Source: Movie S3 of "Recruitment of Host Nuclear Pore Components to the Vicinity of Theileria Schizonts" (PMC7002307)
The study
Theileria is a parasite whose multinucleated schizont stage lives free in the cytoplasm of cattle leukocytes, transforms them, and is shared between the daughter cells at division. The authors use electron microscopy, immunofluorescence and live imaging to examine the host-parasite interface and to ask where host nuclear pore and nuclear transport proteins are found.

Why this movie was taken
It follows one host protein live through late division, alongside images of fixed cells. The cells are TaC12, a Theileria annulata-infected bovine macrophage line, expressing GFP-RanGAP1 (green; RanGAP1 is the host Ran GTPase activating protein, part of the nuclear trafficking machinery) and CLASP1 1256-1538-mCherry (red; a fragment used to label the parasite surface). Left panel: green alone; right panel: green and red merged. Deconvolved time-lapse (DeltaVision), one image every 2 min, printed clock 0 to 36 min; the caption says a single z-stack is shown. Scale bar 10 µm.

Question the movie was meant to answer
Where is GFP-RanGAP1 in the host cell and relative to the parasite, and does its distribution change over time as the host cell finishes dividing?

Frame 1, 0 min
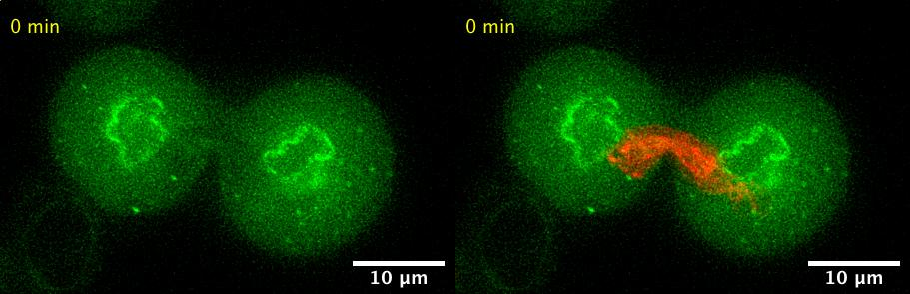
A TaC12 macrophage is completing division and has already begun rebuilding its two nuclei, while its Theileria schizont is still shared between the daughters. The parasite lies directly in host cytoplasm, without an enclosing vacuole, so host proteins can reach its surface. The CLASP1 fragment marks that surface as one continuous body, bent through the narrow junction between the two rounded daughters, its ends close to both nuclei.

RanGAP1 makes Ran hydrolyse GTP on the cytoplasmic side of the nuclear envelope, sustaining the Ran gradient that gives nuclear transport its direction. In other mammalian cells, its SUMO-modified form docks on RanBP2 at the pore's cytoplasmic filaments, disperses from the envelope when pores disassemble in mitosis, and returns as they reform. Here GFP-RanGAP1 outlines each small, crumpled daughter nucleus with an uneven, interrupted rim, which fits envelopes in late telophase with pores probably still being added. A large pool remains diffuse in the cytoplasm, with a few bright puncta of unknown identity. The nuclear interiors are not clearly darker than the cytoplasm, so exclusion may be incomplete.

GFP-RanGAP1 draws no comparable rim around the parasite. The movie can now test whether it gathers there as division finishes.

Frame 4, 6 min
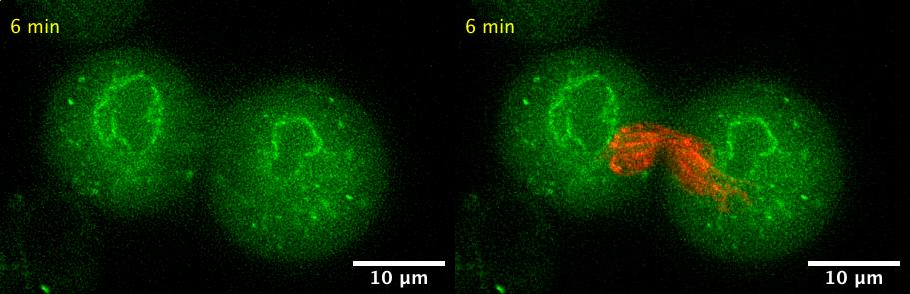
The daughter nuclei are still reassembling, with transport only beginning to sort GFP-RanGAP1. The nucleus nearer the parasite's blunt end fills out, most of it by 2 min, and its GFP-RanGAP1 rim changes from crumpled and broken to a smoother, nearly continuous oval, with a remaining line inside that is probably an envelope fold. Its interior was clearly brighter than the surrounding cytoplasm at 0 min and falls to only slightly brighter by 6 min. The sister's interior is about equal to its cytoplasm. Neither nucleus therefore visibly excludes RanGAP1 yet, although the fall is what export or dilution by a growing, sealing nucleus would produce; less blur from the envelope above and below could contribute. The sister's rim is a cap, open on one side. That gap could be unfinished envelope or pore recovery, or a surface cut obliquely by this single plane.

Cytoplasmic puncta become more numerous, first in the sister cell by 4 min and then in both. They may be pore-protein assemblies, though focus could contribute.

The schizont still spans both daughters, its CLASP1-labelled surface now streaked lengthwise and its waist only slightly slimmer, about 2.7 to 2.4 µm. GFP-RanGAP1 still forms no rim there, even where the parasite abuts a nucleus, so recruitment at this stage favours the nuclear envelope.

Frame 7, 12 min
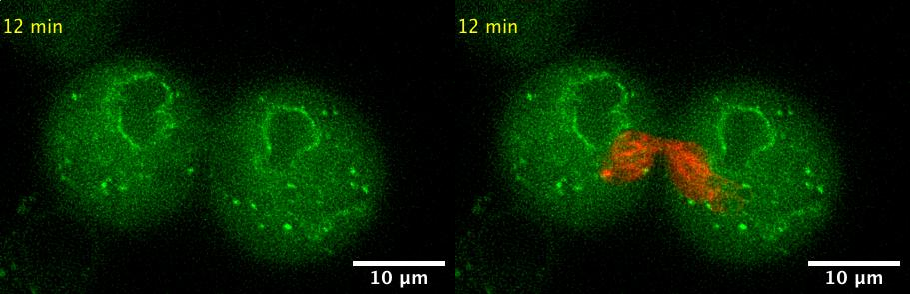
Both daughter nuclei now begin to exclude GFP-RanGAP1. Their interiors drop below the surrounding cytoplasm at 8 min and are about 15% darker by 12 min, as expected if envelopes are sealed and pores are working. The sister's RanGAP1 cap widens into a larger arch with longer flanks, which fits import-driven growth and continued pore addition, though its underside stays open in this plane. The other nucleus does not keep smoothing. What I called an internal fold now forms the edge of its dark interior, and the parasite-facing side is indented, so this nucleus is probably lobed or turning through the plane.

The schizont is already being pinched. It still bridges both daughters, but its CLASP1-labelled waist narrows steadily from about 2.4 to 1.6 µm over these 6 min, at the cleft between the cells. Host cytokinesis probably squeezes it, though drift out of the plane could contribute.

The cytoplasmic puncta now include brighter, chunkier spots in both daughters. In other mammalian cells SUMO-modified RanGAP1 also marks annulate lamellae, ER sheets packed with pore complexes (PMC4671610), and such assemblies are a plausible guess here. Some touch the schizont. One sits on the cleft-facing edge of the first cell's half through most of the interval. On the sister's half a spot seems to move along the edge at 8–10 min, but by 12 min several lie there, so its identity is lost. Contact is punctate, and chance overlap remains possible.

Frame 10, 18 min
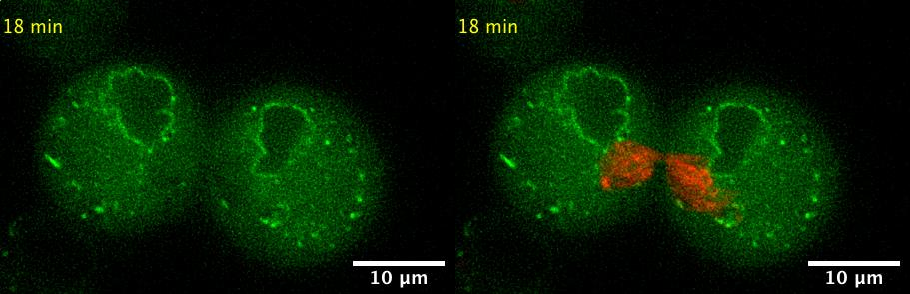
The pinching of the schizont approaches separation. Its CLASP1-labelled waist continues to narrow, from about 1.6 µm at 12 min to 0.9 µm at 16 min, and by 18 min only a thin, dim thread joins the two halves. Host cytokinesis probably squeezes the parasite at the intercellular bridge, but the bridge itself is not labelled, and the thread could also be drifting out of this single plane.

The first nucleus regains a nearly continuous but scalloped RanGAP1 rim. Its sister's rim becomes wavy on the parasite side and gains a faint line along part of its underside, so the gap there was at least partly sectioning or unfinished recovery. Both interiors darken further, to about 70% of the surrounding cytoplasm, consistent with sealed, transport-competent envelopes.

Some RanGAP1 assemblies now appear as short rods, including one about 2 µm long near the first cell's margin. This strengthens the annulate-lamellae guess, since sheets seen edge-on would look linear, but does not prove it.

Small spots lie repeatedly along both halves of the schizont: one stays on the cleft-facing edge of the first cell's half until about 16 min before fading, and one on the sister's half holds nearly the same place from 14 to 18 min. Local association is plausible. In Theileria-infected cells, annulate lamellae containing RanGAP1 disperse in mitosis and realign near the schizont once cytokinesis completes (PMC8096294), so patches, not a continuous rim, may be how recruitment begins.

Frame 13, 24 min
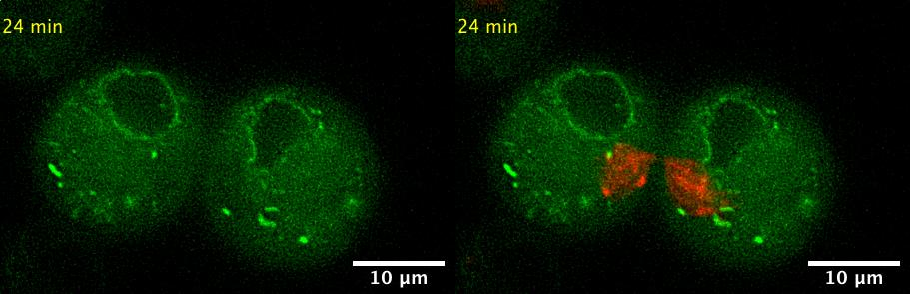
The schizont now looks almost partitioned between the daughters. Its CLASP1-labelled halves taper to facing tips, and the thin link between them fades into a dark gap by 22 min, with at most a faint trace at 24 min. Host cytokinesis is probably finishing the split, but a thread outside this plane could persist.

The first nucleus rounds up: its scallops flatten, and the pointed end that touched the parasite at 20 min retracts, leaving a smoother oval, as expected if import and membrane addition tension the envelope. The sister nucleus stays dark inside and gains a fuller GFP-RanGAP1 line beneath it by 22 min, which weakens again at 24 min and remains faint on the flank away from the first cell. Sectioning through an uneven surface could cause that fluctuation.

In the sister cell, RanGAP1 assemblies become fewer but larger. Curved bands about 2 µm long lie at the parasite's far end there, making sheet-like annulate lamellae more plausible, though assemblies moving through focus could mimic coalescence. The first cell keeps about as many, mostly on its outer side away from the division site.

A spot brightens on the shoulder of the first cell's schizont where the nucleus had touched; it may be retained pore-bearing membrane. On the sister's half, a spot remains on the underside throughout the interval. Contact remains local, as discrete patches.

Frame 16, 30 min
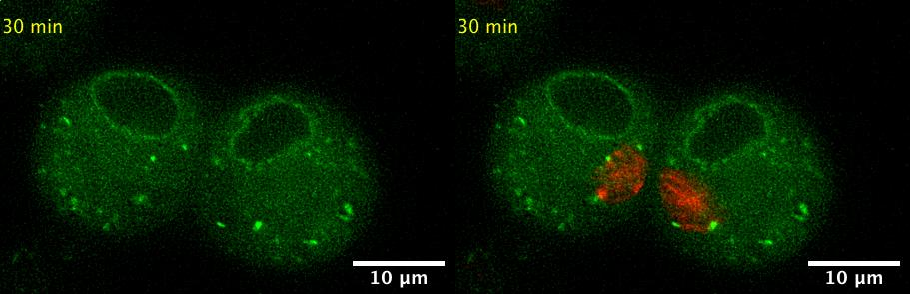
The schizont now behaves as two separate parasites. Each CLASP1-labelled half blunts its facing tip, the first cell's most clearly, and the gap widens, with no thread visible in this plane by 30 min. Loss of tension after host abscission would explain this, though abscission itself is not resolved. The daughters themselves settle against each other: the dark cleft below the junction fills with cytoplasm, lengthening their apparent contact by a few micrometres, as if they relax and flatten together after the division furrow has done its work.

The GFP-RanGAP1 line beneath the sister nucleus strengthens by 26–28 min, and by 30 min it is a nearly closed, still wavy oval. The earlier gap was therefore not a lasting hole in the envelope; sectioning or late pore recovery both remain possible. The first nucleus is smoother and more elongated.

RanGAP1 assemblies differ in stability. The rod at the first cell's margin thickens, then gives way to small scattered spots. On the sister's schizont, an underside spot and a far-end spot stay on the edge and shift with it by 1–1.5 µm; the underside spot can be followed there since 14 min, if it is the same one. The first cell's shoulder spot also persists, and a new spot joins it on the side facing the sister at 30 min. This strengthens the case for local association, probably with annulate lamellae, although free assemblies can last as long. Coverage is patchy, not a rim.

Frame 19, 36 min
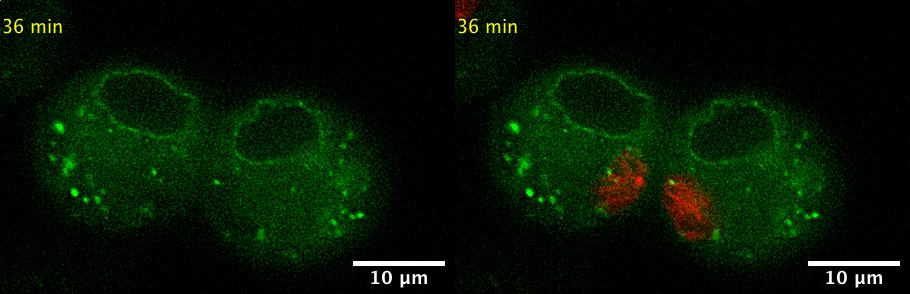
The sister nucleus completes its recovery in this plane. GFP-RanGAP1 encloses it continuously from 32 min, and its waves flatten into a broader oval with one remaining notch, as expected if import and membrane addition are inflating a sealed envelope. The first nucleus also stays sealed and dark inside, but it draws out a corner toward the sister cell from 34 min, so its shape is still changing. Both interiors are now only about half to two-thirds as bright as the surrounding cytoplasm.

In the sister cell, RanGAP1 assemblies shift toward the outer side, away from the division site, joining the arrangement the first cell already had. In the first cell, rods seen there at 32 min give way to chunkier spots. This could reflect transport or ER sorting, though movement through focus could contribute.

The two schizont halves remain separate, and their RanGAP1 patches turn over. On the sister's half the far-end spot fades by 32 min and the underside spot by 34 min, with a dim far-end patch at 36 min, while a new spot appears at the tip facing the division site at 32 min and is bright there at 36 min. On the first cell's half the shoulder spot persists, shifting about 1.5 µm with the parasite, and its neighbour lasts until 34 min. Through 36 min, RanGAP1 rims the nuclei, while its parasite contact stays in discrete patches, some lasting and some brief. That would fit early realignment of annulate lamellae, but pore proteins are not independently marked here.

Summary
RanGAP1 helps maintain the Ran gradient that directs nuclear transport. In other mammalian cells, its SUMO-modified form docks at nuclear pores and returns as they reform after mitosis. At 0 min, GFP-RanGAP1 already outlines two small, crumpled daughter nuclei, but their interiors are as bright as the surrounding cytoplasm or brighter. They fall below it from 8 min and reach roughly half to two-thirds of it by 30–36 min, consistent with sealed envelopes excluding RanGAP1. In this plane the nuclei roughly double in area and smooth unevenly. The first has a nearly continuous rim by 18 min; its sister closes by 30–32 min. Import and membrane addition probably inflate them.

The CLASP1-labelled schizont, lying free in the cytoplasm, initially spans both daughters. Its waist narrows steadily from about 2.7 µm at 0 min to 1.6 µm at 12 min and under 1 µm by 16 min, its link fades by 22–24 min, and two blunt-ended halves sit apart by 30 min. Host cytokinesis probably drives this partition, though abscission is not resolved. Meanwhile, cytoplasmic RanGAP1 puncta multiply, mainly by 12–18 min, some become rods or bands, and by 36 min most lie toward the daughters' outer sides.

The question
The movie answers this largely. GFP-RanGAP1 is at the nuclear envelope, diffuse in the cytoplasm and in bright assemblies, some on the schizont surface. Its distribution changes: interrupted rims become closed outlines around dark nuclei, and puncta appear and enlarge. The diffuse pool dims by about half; neighbouring cells fade too, so bleaching is the likely reason, and it exaggerates how prominent late puncta look.

On the parasite, RanGAP1 never forms a continuous rim, but a rim is not the expected pattern. In the companion fixed-cell movie from late cytokinesis or G1, RanGAP1 forms short bars and patches on and between the schizont's lobes. Here patches lie on both halves; one can be followed for about 12 min (24–36) and another for about 18 min (14–32), if each is a single spot, while others are brief. Spots are not consistently denser at the parasite edge than elsewhere, at most about twofold denser at 26–28 min, and free spots last as long. The nuclear result is clear; specific recruitment is suggested, not proven, by this one cell pair in one plane. The movie may also end too early: in the companion GFP-Ran time-lapse, lines on the parasite become clear only some 40 min or more after the daughters separate.

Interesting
1. RanGAP1 assemblies appear as nuclei recover, some as rods or bands about 2 µm long (18 and 24 min). They are probably annulate lamellae, which carry SUMO-modified RanGAP1 in mammalian cells (PMC4671610) and can supply pores to the growing nucleus in G1 (PMC13180977); overexpression aggregates are the alternative. Confidence is moderate. Staining for RanBP2 and other nucleoporins, with correlative electron microscopy, including in uninfected cells, would test it.

2. RanGAP1 patches that travel with the schizont may be annulate lamellae realigning near it. These membranes are reported to surround interphase schizonts, disperse in mitosis and realign after cytokinesis, lying close to the parasite membrane without touching it (PMC8096294). Confidence is moderate for the identity but low that each spot is tethered, because several fade. Three-dimensional tracking for two hours, against randomised parasite positions, would test it.

3. The schizont halves blunt after their link disappears (24–30 min), while the daughters press together, suggesting release from tension. Confidence is moderate for the shape change and low for the cause. Imaging the full volume with a midbody or membrane marker, and blocking abscission or cutting the link by laser, would separate host squeezing from parasite self-division.

